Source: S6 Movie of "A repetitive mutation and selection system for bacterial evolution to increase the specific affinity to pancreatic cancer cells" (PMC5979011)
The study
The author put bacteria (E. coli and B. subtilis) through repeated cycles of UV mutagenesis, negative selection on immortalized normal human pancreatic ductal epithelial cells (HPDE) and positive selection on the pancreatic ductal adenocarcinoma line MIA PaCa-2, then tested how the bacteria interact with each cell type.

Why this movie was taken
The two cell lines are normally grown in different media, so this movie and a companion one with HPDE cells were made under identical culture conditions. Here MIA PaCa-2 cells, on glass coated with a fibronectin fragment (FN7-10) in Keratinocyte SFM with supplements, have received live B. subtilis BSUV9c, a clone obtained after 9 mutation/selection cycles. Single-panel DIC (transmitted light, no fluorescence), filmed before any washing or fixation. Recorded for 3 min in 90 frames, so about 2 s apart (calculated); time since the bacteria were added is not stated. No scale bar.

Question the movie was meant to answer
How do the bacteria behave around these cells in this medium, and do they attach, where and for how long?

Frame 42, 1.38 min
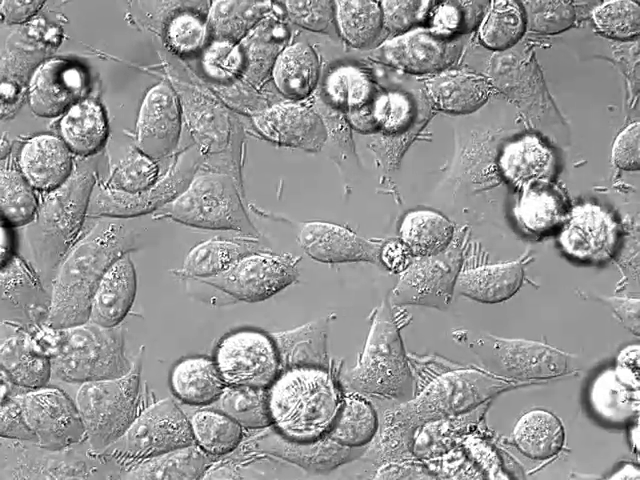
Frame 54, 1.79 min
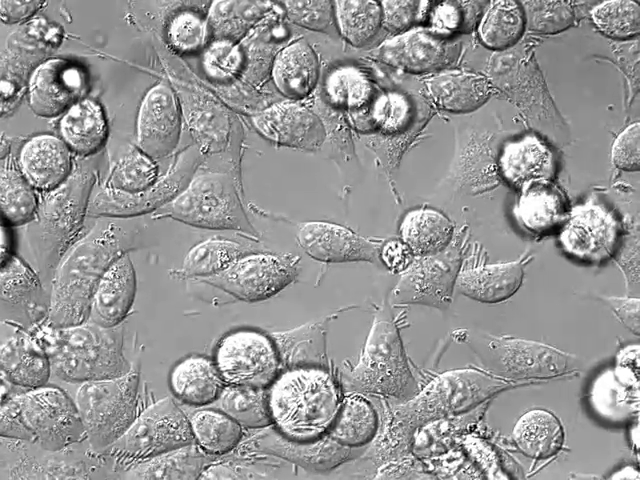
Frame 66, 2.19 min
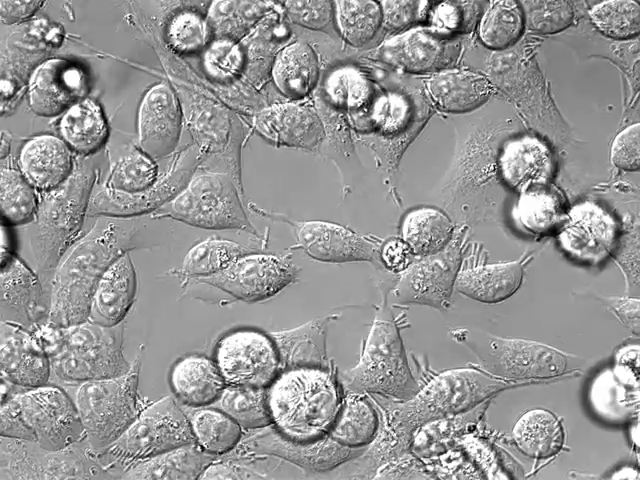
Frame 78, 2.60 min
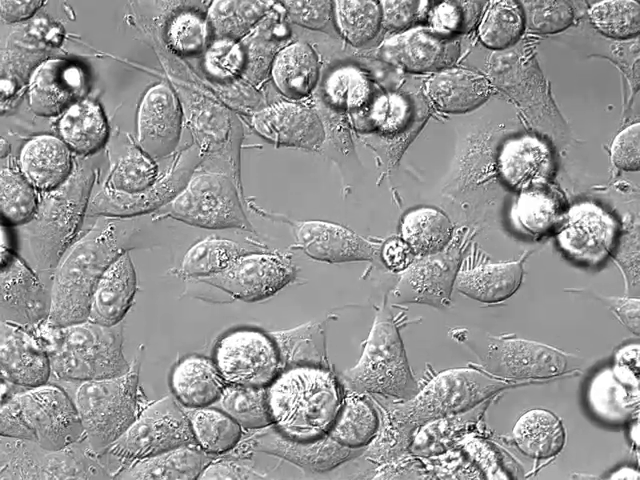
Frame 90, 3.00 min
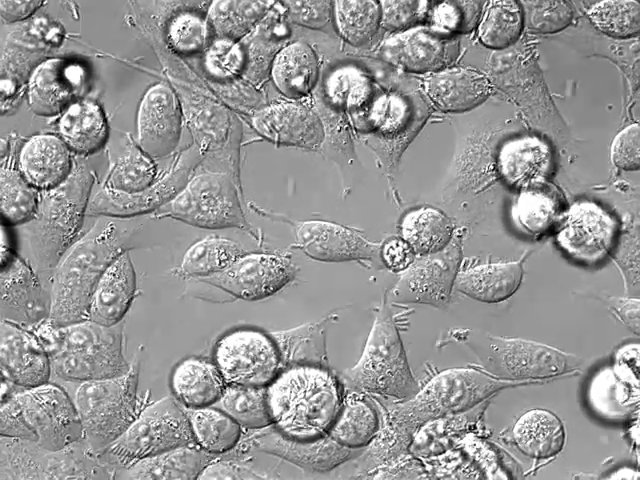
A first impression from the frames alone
Neighbouring tethered rods change angle together, and two rows alter at nearly the same time. Seen: the right-hand row is fanned around 2.56-2.63 min. Both rows lean the same way at 2.80-2.90 min. By 3.00 min the right-hand row is short stubs and the left-hand row is no longer distinct. Inference: independent thermal wobble should not tilt neighbours alike, so local flow, steric or flagellar coupling, or movement of the shared membrane is possible. Tilt out of focus could mimic the loss. Cell outlines nearby look steady, which argues against a pure whole-field focus change.

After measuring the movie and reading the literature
Packed bacteria in one comb often tilt together
In two comb-like rows of bacteria stuck by one end to cancer cells, neighbours often swing together, usually when the number of visible rods in the row changes, but two rows side by side do not reliably move as one and two crowds in a second movie showed no such link.

The first reader saw bacteria standing by one end on two neighbouring MIA PaCa-2 cells and thought that neighbours tilted together and that the two facing rows changed at nearly the same time.

The negative results come first. Joint tilting was clear in 2 of 4 rows tested in this movie and in neither of 2 clusters in S2. The two facing rows are not reliably linked: the left row kept its angle when the right row made its largest jump, and pairs across the rows range from -0.21 to 0.44. No movie in the paper has non-motile bacteria, labelled flagella or a z-stack, so the cause cannot be tested directly.

The frames themselves are described correctly. The right-hand row is fanned until frame 82; its right half then goes from 60 to 30 degrees by frame 85. Within this row all 6 pairs of points change angle in a correlated way, 0.20 to 0.43. The mean for all rows is 0.17 against a shuffled value of 0.00 +/- 0.04, and 0.03 between rows. By frame 90 the left-hand row has vanished while its neighbours stay sharp, so detachment is more likely than loss of focus; this is one event at the very end.

Rows change in jumps. Of 14 jumps above 10 degrees in two rows, 9 fall on a step where the number of rod peaks changes, more than shifted controls give. A comb on the nearby triangular cell shows it best: its fan swings one way when a rod is lost at frame 68 and the other way at frame 80, just after a newcomer docks. In the named row a long visitor in frame 76 comes with a small, reversible dip. Yet 11 of 20 count changes bring no jump, visitors at frames 62 and 84 moved the comb little, one row loses the link at a 12 degree threshold, and swinging rods can themselves alter the count.

I think touching rods re-packing is the likeliest cause in these two rows (about 65%). Coupling through flagellar flow is possible. Bulk flow and cell movement fit poorly.

The paper reports leading-pole attachment, its frequency and its duration, but in the passages and figures read it does not describe combs or joint motion. Motile Salmonella gathering at cell obstacles is known, and contact alignment of rods is known elsewhere (abstracts). What remains is a small new case, seen in one movie, of a known kind of behaviour.

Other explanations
(1) Hydrodynamic or flagellar coupling between neighbours: about 15%. For: motile bacteria at touching distance; 11 of 20 count changes without a jump leave room for it. Against: no direct evidence in DIC, which does not show flagella. Not excluded.

(2) Separate rearrangements that only look joint (independent swings, fixed-point sampling, compression steps): about 12%. For: S2 clusters and 2 of 4 main-movie rows are uncorrelated. Against: the right row is positive at 15-22 px separation, beyond the smoothing.

(3) Local or bulk flow: about 5%. For: the named comb and comb B step the same way at 82->83. Against: between-row mean 0.03, and the left row about 15 px away does not follow.

(4) Shared membrane movement: about 2%. Against: outline and texture steady during jumps; the two rows stand on different cells.

(5) Focus or out-of-plane tilt: about 1% for the angles, about 20% for loss of the left row. Against: neighbours stay sharp. Individual rods lifting out of plane cannot be excluded without a z-stack.

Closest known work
PMC5979011 (source, opened at passages): same bacteria, pole attachment and detachment; bacteria are counted singly.

PMC3406100 (nearest other paper opened, at passages): motile Salmonella swim along surfaces and stop at obstacles such as the base of rounded cells, for physical reasons. Same: motile bacteria collecting at particular cell sites. Differs: the passages read describe no side-by-side rows and no joint angles.

PMC4550276 (abstract only): simulations of Myxococcus test alignment and clustering by mechanical contact; gliding cells, not pole-anchored.

PMC7584633 (abstract only): steric order among self-propelled rods, theory.

PMC13299615 (abstract only): collective lifting in pilus-driven biofilm carpets.

Left as new: step-like joint tilting in 2 rows of pole-attached B. subtilis on mammalian cells. The few searches made did not find it; that is not proof of absence.

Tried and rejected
Whole-field focus change and drift: rejected for frames 76-90. Bulk flow as the general cause: between-row mean 0.03. Membrane movement: not visible. A lower-left comb was considered as the named site and rejected by eye because it hardly moved. Repeat in S2: tested, negative. Link of jumps to rod number: supported at 8 and 10 deg, lost in the right row at 12 deg. Jump at frame 61 in the right row coincides with a keyframe and may be a codec effect. The right row's rightmost sampling point was dropped from the jump count because it falls on the cell edge after frame 83. Peak counts in the left row and comb C were too noisy to use.

